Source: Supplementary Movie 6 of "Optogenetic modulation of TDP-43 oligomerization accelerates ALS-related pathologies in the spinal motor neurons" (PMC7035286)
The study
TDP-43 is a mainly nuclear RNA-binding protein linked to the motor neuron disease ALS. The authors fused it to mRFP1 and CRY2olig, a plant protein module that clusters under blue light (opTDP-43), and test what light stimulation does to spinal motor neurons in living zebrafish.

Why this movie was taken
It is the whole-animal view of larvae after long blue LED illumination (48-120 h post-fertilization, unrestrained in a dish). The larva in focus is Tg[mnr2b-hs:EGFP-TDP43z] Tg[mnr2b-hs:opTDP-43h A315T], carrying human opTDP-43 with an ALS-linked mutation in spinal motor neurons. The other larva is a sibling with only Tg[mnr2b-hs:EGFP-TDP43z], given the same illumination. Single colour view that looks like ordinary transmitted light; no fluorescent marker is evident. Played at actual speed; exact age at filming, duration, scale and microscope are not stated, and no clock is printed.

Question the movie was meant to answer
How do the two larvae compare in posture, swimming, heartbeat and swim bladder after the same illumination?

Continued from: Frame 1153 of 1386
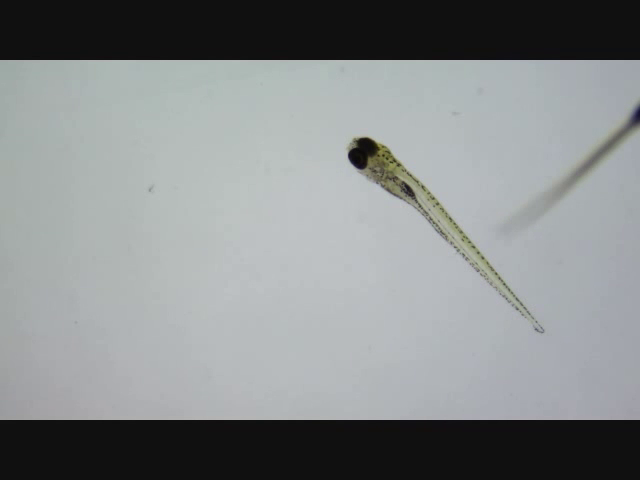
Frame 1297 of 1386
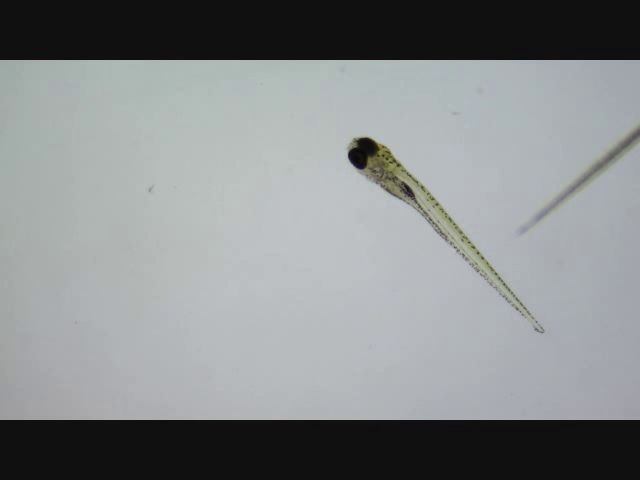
The sibling's spinal swimming circuit is quiet again after a very modest bout. By 24 frames later its tail is straight and sharp, and the bladder region has left the view. The tail tip then creeps headfirst by only a few percent of a body length, so this bout left little momentum, unlike the long coast after the powerful turn. The visible trunk also pivots gradually by about three degrees, nearer to the tail tip than to the trunk, without bending. Axial muscle is therefore probably not turning it; water movement or unseen pectoral fin strokes could be swinging the front of the body. With head and bladder outside the view, the sibling's balance can no longer be read.

The opTDP-43 larva stays fixed, straight and rolled, with a small patch above its gut, for the whole interval. Nothing covers it now, and its chest pulses regularly, about 11 times at 12 to 13 frame intervals. Its heart muscle therefore appears to work while its trunk muscle stays idle, which fits a fault in motor control better than a dying animal. The shared quiet still adds little on paralysis.

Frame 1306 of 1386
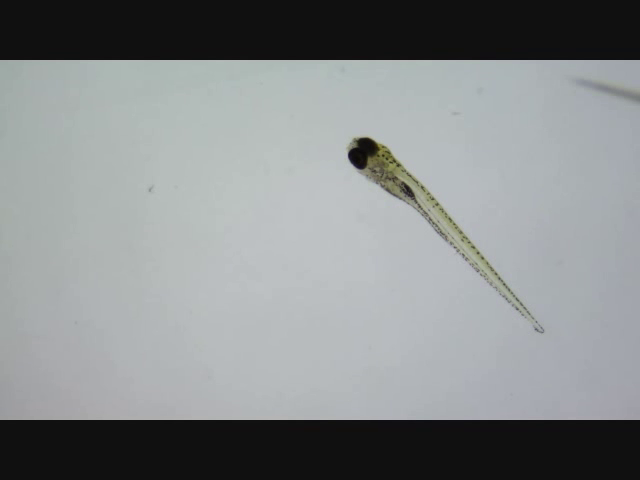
The sibling's spinal circuit breaks its quiet with another sharp turn. Within two frames its rear body is curved, with the inside of the bend on the turning side. The tail then smears into a broad fan, too fast to resolve, and is nearly straight again by eight frames after the start. The trunk's line has swung by roughly 55 degrees, opposite to the earlier powerful turn. Motor neurons on the turning side probably fired strongly first, with alternating left-right drive following, so both sides of its motor system still appear able to lead a turn. Less of the tail remains in view, but with the head outside it, forward thrust cannot be separated from rotation. A routine turn or an escape remains possible.

The opTDP-43 larva makes no bend or righting movement and stays rolled, with a small patch above its gut. This adds one more manoeuvre to the contrast, but the stimulus reaching it is unknown, and the interval is shorter than one cycle of its chest pulse.

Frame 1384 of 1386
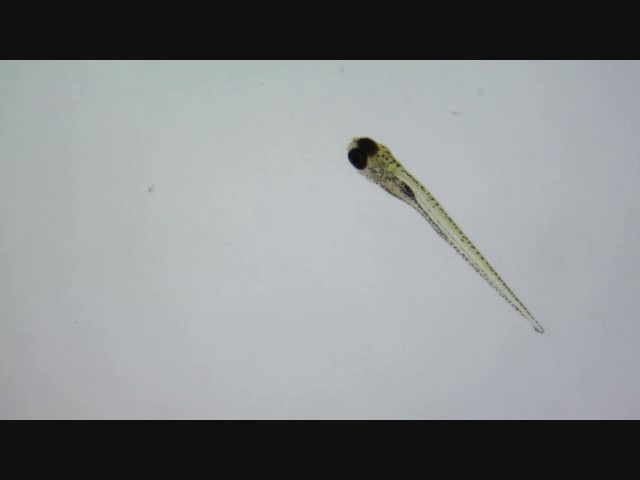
The sibling's motor circuit lets the turn fade into a glide, then probably fires one last bout that carries the fish out of view. Its tail tip advances about 10% of a body length in 39 frames, with each step shorter than the last, as drag slows an undriven body. It is almost at rest at frame 1348 and gone three frames later, although leaving required more than a tenth of a body length. Drag cannot re-accelerate a fish, so renewed motor drive fits best, though no beat was captured.

The opTDP-43 larva ends as it began: rolled, straight-bodied and in place, with the small patch above its gut unchanged. Across the movie it shows no swimming, visible trunk bend or righting while the sibling repeatedly swims and turns, only three shifts of well under 1% of a body length. That fits severely weakened spinal motor output, with poor bladder inflation a likely consequence, but argues against complete paralysis. Its chest pulses to the end, about six times here, so its heart probably keeps beating; the sibling's heartbeat cannot be seen. A single pair, without an unilluminated opTDP-43 larva or a touch test, cannot establish light dependence or the site of the fault.

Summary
Spinal motor neurons drive the trunk muscle, whose left-right bends propel and steer the larva, while vestibular control and a gas-filled swim bladder help it hold its posture. After the same illumination, the EGFP-TDP43z sibling uses this system throughout. It alternates forward bouts (by frames 28, 61, 685, 889 and 1153) with drag-braked glides and quiet hovers (frames 64-331, 346-520, 829-880). It makes sharp turns at about frames 346, 829, 982 and 1306, in both directions, so motor neurons on either side can lead. It stays back-up while its head is visible, and leaves the view between frames 1348 and 1351, probably with a last bout.

The opTDP-43h A315T larva stays in one place from frame 1 to 1384, rolled and straight, with no swimming, visible trunk bend or righting, and probably rests on the dish floor. Its chest pulses regularly, about once every 13 frames, most likely its heartbeat. It also makes three tiny shifts, each well under 1% of a body length (from frames 325, 760 and 952). Weak spinal motor output would explain this, but opTDP-43 clustering and motor neurons cannot be seen. No clock is printed, so times are frame numbers.

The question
The movie answers most of it. Posture differs clearly: the opTDP-43 larva lies rolled with overlapping eyes, while the sibling holds its back up with its eyes side by side (frames 1, 331, 817). Swimming also differs clearly: the sibling swims and turns (frames 28, 346, 685, 829, 982), while the opTDP-43 larva shows none. The swim bladder probably differs: the sibling's large dark oval contrasts with a narrow, unchanging patch in the opTDP-43 larva (frames 520, 817, 1384), though pigment and viewing angle affect this comparison. The opTDP-43 larva's heart appears to beat steadily whenever its chest is uncovered (frames 64-331, 982-1384). At 30 frames per second, an assumed rate, that would be about 140 beats per minute, inside the 120-180 range given for zebrafish (PMC8533103). The sibling's heartbeat is not resolved, so the two hearts cannot be compared. One pair, without unilluminated or touch-tested opTDP-43 larvae, cannot establish light dependence. A later review reports failed bladder inflation with impaired motor activity in only 13% of illuminated A315T larvae (PMC8012537), so this larva need not be typical.

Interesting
The opTDP-43 larva's heart appears to keep its rhythm while its trunk stays idle. Heart muscle paces itself, so a fault confined to motor neurons would spare it, and a dying animal becomes an unlikely explanation. Confidence is high for the pulse and moderate for its being the heart. Higher magnification at a stated frame rate, in both larvae, would test this.

The opTDP-43 larva's three tiny shifts are largest at the front of the body and begin while the sibling is not swimming (frames 325-331, 760-769, 952-961). Some motor neurons may still drive weak trunk, fin, jaw or eye contractions. Confidence is high for the first two shifts, lower for the third, and low for the cause. Magnified filming with electrical recording from trunk muscle would test this.

The opTDP-43 larva gives no clear response when the sibling beats close by (frames 685, 829, 982), and never rights itself. The block could be motor, sensory or central, or the stimulus too weak; righting also uses buoyancy (PMC10006170), so an empty bladder could itself leave it tilted. Confidence is moderate for the non-response and low for its origin. Calibrated touch, motor nerve recording, and siblings kept from gulping air would separate these.

